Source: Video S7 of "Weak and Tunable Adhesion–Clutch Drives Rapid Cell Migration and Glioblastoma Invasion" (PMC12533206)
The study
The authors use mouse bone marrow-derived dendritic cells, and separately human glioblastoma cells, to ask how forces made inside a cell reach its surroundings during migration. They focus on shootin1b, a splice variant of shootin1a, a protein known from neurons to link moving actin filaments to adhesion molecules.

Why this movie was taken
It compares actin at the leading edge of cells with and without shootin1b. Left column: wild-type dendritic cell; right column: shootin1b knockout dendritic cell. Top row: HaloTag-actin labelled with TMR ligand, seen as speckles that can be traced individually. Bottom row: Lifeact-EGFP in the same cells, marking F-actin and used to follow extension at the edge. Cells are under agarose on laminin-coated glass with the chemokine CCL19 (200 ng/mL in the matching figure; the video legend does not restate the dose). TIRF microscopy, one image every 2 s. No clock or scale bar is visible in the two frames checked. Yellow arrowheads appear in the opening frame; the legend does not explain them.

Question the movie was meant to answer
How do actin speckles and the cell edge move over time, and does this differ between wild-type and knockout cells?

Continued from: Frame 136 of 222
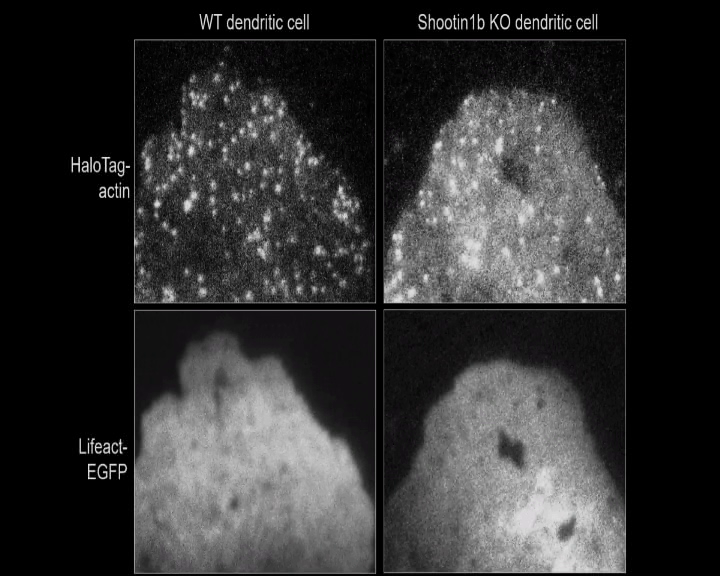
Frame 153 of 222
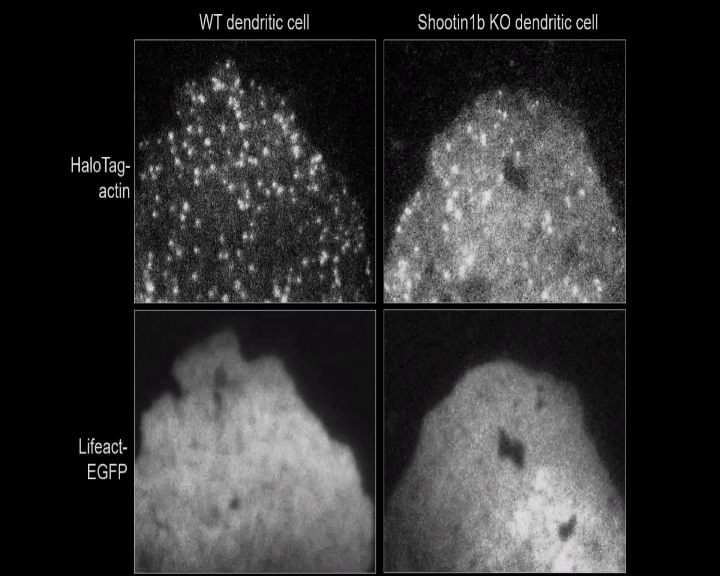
Both cells keep remodelling their edges locally while the difference in backward slip remains. In the wild-type cell, Lifeact shows the middle lobe, now the leader, sharpening into a narrow tip while its outer side bulges over the neighbouring cleft. The formerly tallest lobe hardly moves. HaloTag-actin speckles gather at the new tip, fitting incorporation where protrusion is focused, and slip back slowly. The flank-shoulder cluster disperses, so any anchoring there was brief, but speckles keep reappearing at the notch next to it, perhaps a site of repeated assembly.

The knockout's apex roughly holds position although its actin slides back about three times faster, so rapid assembly and rapid slip nearly cancel there. One shoulder recedes, leaving a dip, while the opposite flank's notch fills. Speckles crowd that filling flank and then thin there, with others lying farther inward, as expected if flow carries them from the edge; turnover probably contributes.

The wild-type cell also holds a fixed Lifeact-poor slit and pit, so such gaps are not specific to the knockout.

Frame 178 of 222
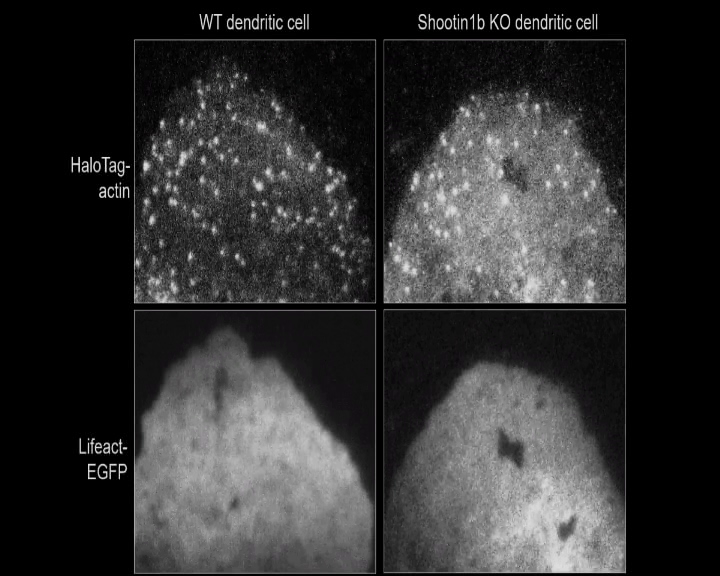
The wild-type cell merges its separate lobes into one tapered front, probably because assembly outpaces backward slip most strongly in the recesses. Lifeact shows the deep cleft beneath the leading middle lobe filling to a nearly continuous slope, while the leading tip creeps forward only slightly and the flank shoulder flattens into its surroundings. HaloTag-actin speckles thin at the tip, leaving it hazy. They slip back slowly within the front, and those in the denser zone well behind it are almost stationary, so that zone mainly reflects incorporation and turnover.

The knockout fills its flank notch too, and its apex broadens towards that side as the opposite shoulder rounds off, with little forward gain. Speckles line the filling flank and then also appear just inside it. Behind the apex, several can be followed continuously from near the edge towards the cell interior, at more than twice the wild-type speed, so newly assembled actin is carried inward while the edge stands nearly still. Edge smoothing therefore does not require shootin1b, but sustained grip on the network may. Both gaps stay fixed while the surrounding actin flows past.

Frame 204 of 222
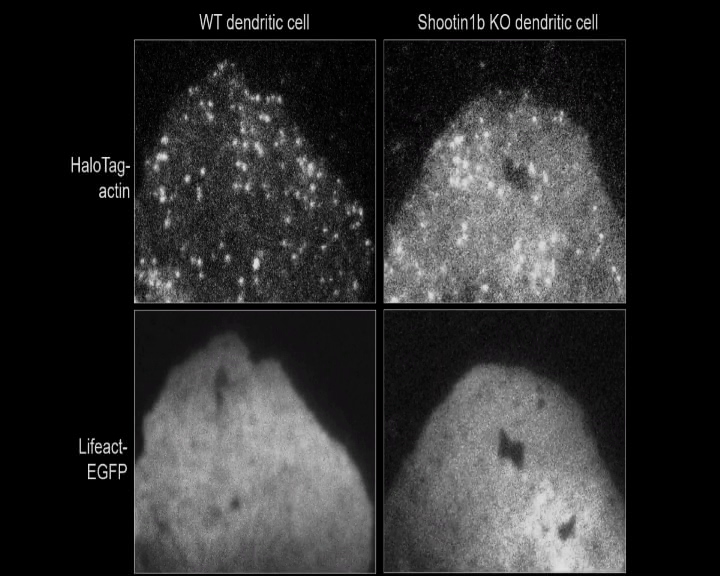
Both cells keep renewing actin behind fronts that have stopped gaining ground, with much faster rearward slip in the knockout. In the wild-type cell, Lifeact shows the leading tip blunting and giving back a little, while a small dip deepens between it and the formerly tallest lobe. My earlier reading of lobes merging into one tapered front was therefore too one-directional. HaloTag-actin speckles in the dense zone well behind the front thin out, while new ones repopulate the hazy tip and line the neighbouring lobe's rim. Incorporation at the membrane thus continues without visible advance; slow slip in the leading lobe takes up some of it.

The knockout's apex gives back a little ground and then barely moves, and its shoulders round off. Speckles behind the apex can be followed rearward over successive exposures, and a cluster later lies farther inward beside the larger gap, as expected if flow carries actin from the edge. The knockout's last new exposure comes by frame 196, slightly before the wild-type's, so its stillness after that is a held image rather than a stalled front. The gaps in both cells stay fixed.

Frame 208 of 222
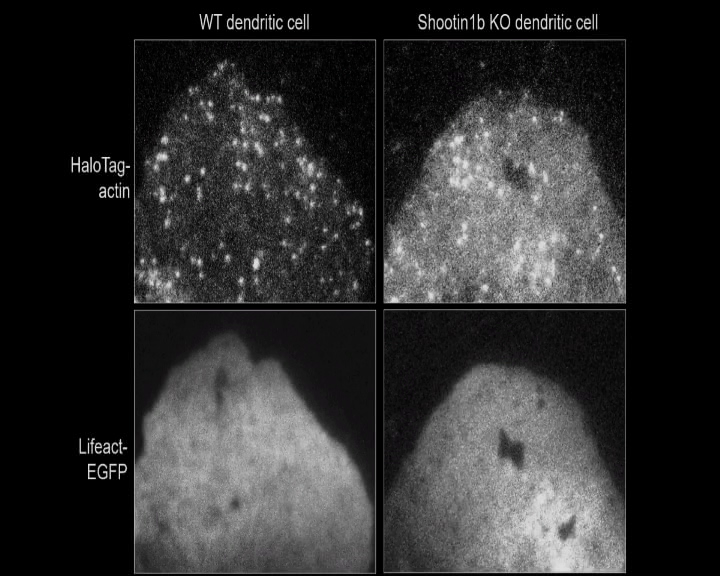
Neither cell shows any actin remodelling or edge movement over this interval. Every HaloTag-actin speckle keeps its place and brightness, including the wild-type speckles at the leading tip and the knockout cluster beside the larger gap. Lifeact shows the wild-type dip and both knockout shoulders unchanged. Earlier, speckles in both cells rearranged between exposures, so a halt in both separate cells is very unlikely to be biological. As at the opening, the last exposure of each cell is probably being held at the end of the recording.

This stillness therefore says nothing about clutch grip, stalled polymerization or slowed flow in either genotype. My last note's claim that the fronts had stopped gaining ground should rest only on the changing exposures before this hold. Those left the wild-type middle lobe in the lead with slowly slipping actin beneath it, and the knockout near its starting outline despite actin that streamed rearward faster.

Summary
Dendritic cells advance when actin assembly at the front outpaces backward slip of the network. A clutch to laminin should slow the slip and favour advance. The image is held until about frame 31 and again from frame 196 (knockout) or 204 (wild type). In between, each cell steps through about 95 distinct exposures, or roughly 3 min at one image every 2 s, so frame numbers do not convert directly to time.

The wild-type cell moves its lead between lobes. The middle lobe, the one under the arrowheads, overtakes the formerly tallest lobe by frame 81 (about a minute of recording), leads further by frame 136 (about 2 min), then largely stalls. The cleft on its outer side fills by frame 178. The formerly tallest lobe ends slightly behind where it began.

The knockout apex gives back ground from frame 51 to about 75, recovers past its starting line by frame 113, then falls back and ends close to where it began. Throughout, its HaloTag-actin speckles stream away from the edge.

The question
The movie answers both parts for this pair of cells. Knockout speckles behind the apex move rearward about three times faster than those in the wild-type lobes, assuming equal magnification; farther back, wild-type actin is almost stationary. Edge extension differs in the opposite sense: the wild-type middle lobe makes a large net gain, the knockout apex almost none. While the wild-type lobe advanced (frames 35–113), its edge moved out about as fast as its actin slipped back, so roughly half of assembly became protrusion. In the knockout slip consumed nearly all of it. This fits weaker actin–laminin coupling without shootin1b, which is an established clutch in migrating olfactory interneurons [PMC7490296]. In the paper's Supplementary Video 6, dendritic-cell actin likewise creeps on laminin but streams rearward on PDL, as expected when grip is lost.

Limits: one cell per genotype and no scale bar. The knockout can protrude despite fast slip (frames 81–113), and the wild-type's formerly tallest lobe gains nothing despite slow slip, so assembly rate matters too.

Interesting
1. F-actin-poor gaps stay almost fixed on the glass in both cells, even though the knockout network flows back by about five gap-lengths. They could be ventral lift-off or obstacles. Fixed position: confident; cause: unsure. Interference reflection microscopy with a membrane dye could distinguish lift-off from actin loss.

2. Dense speckle zones in the wild-type cell shift rearward several times faster than the speckles in them (frames 105–132). They may be travelling regions of incorporation and disassembly. Mismatch: moderately confident; cause: unsure. Sparser label with an Arp2/3 marker would test this.

3. The wild-type front stays uneven, with one lobe taking over from another, while the knockout remains mostly a smooth dome. Shootin1b might concentrate traction in local patches, or these may simply be two different cells. The genotype link is speculative; edge curvature and traction maps in many cells, including shootin1b rescue, would test it.

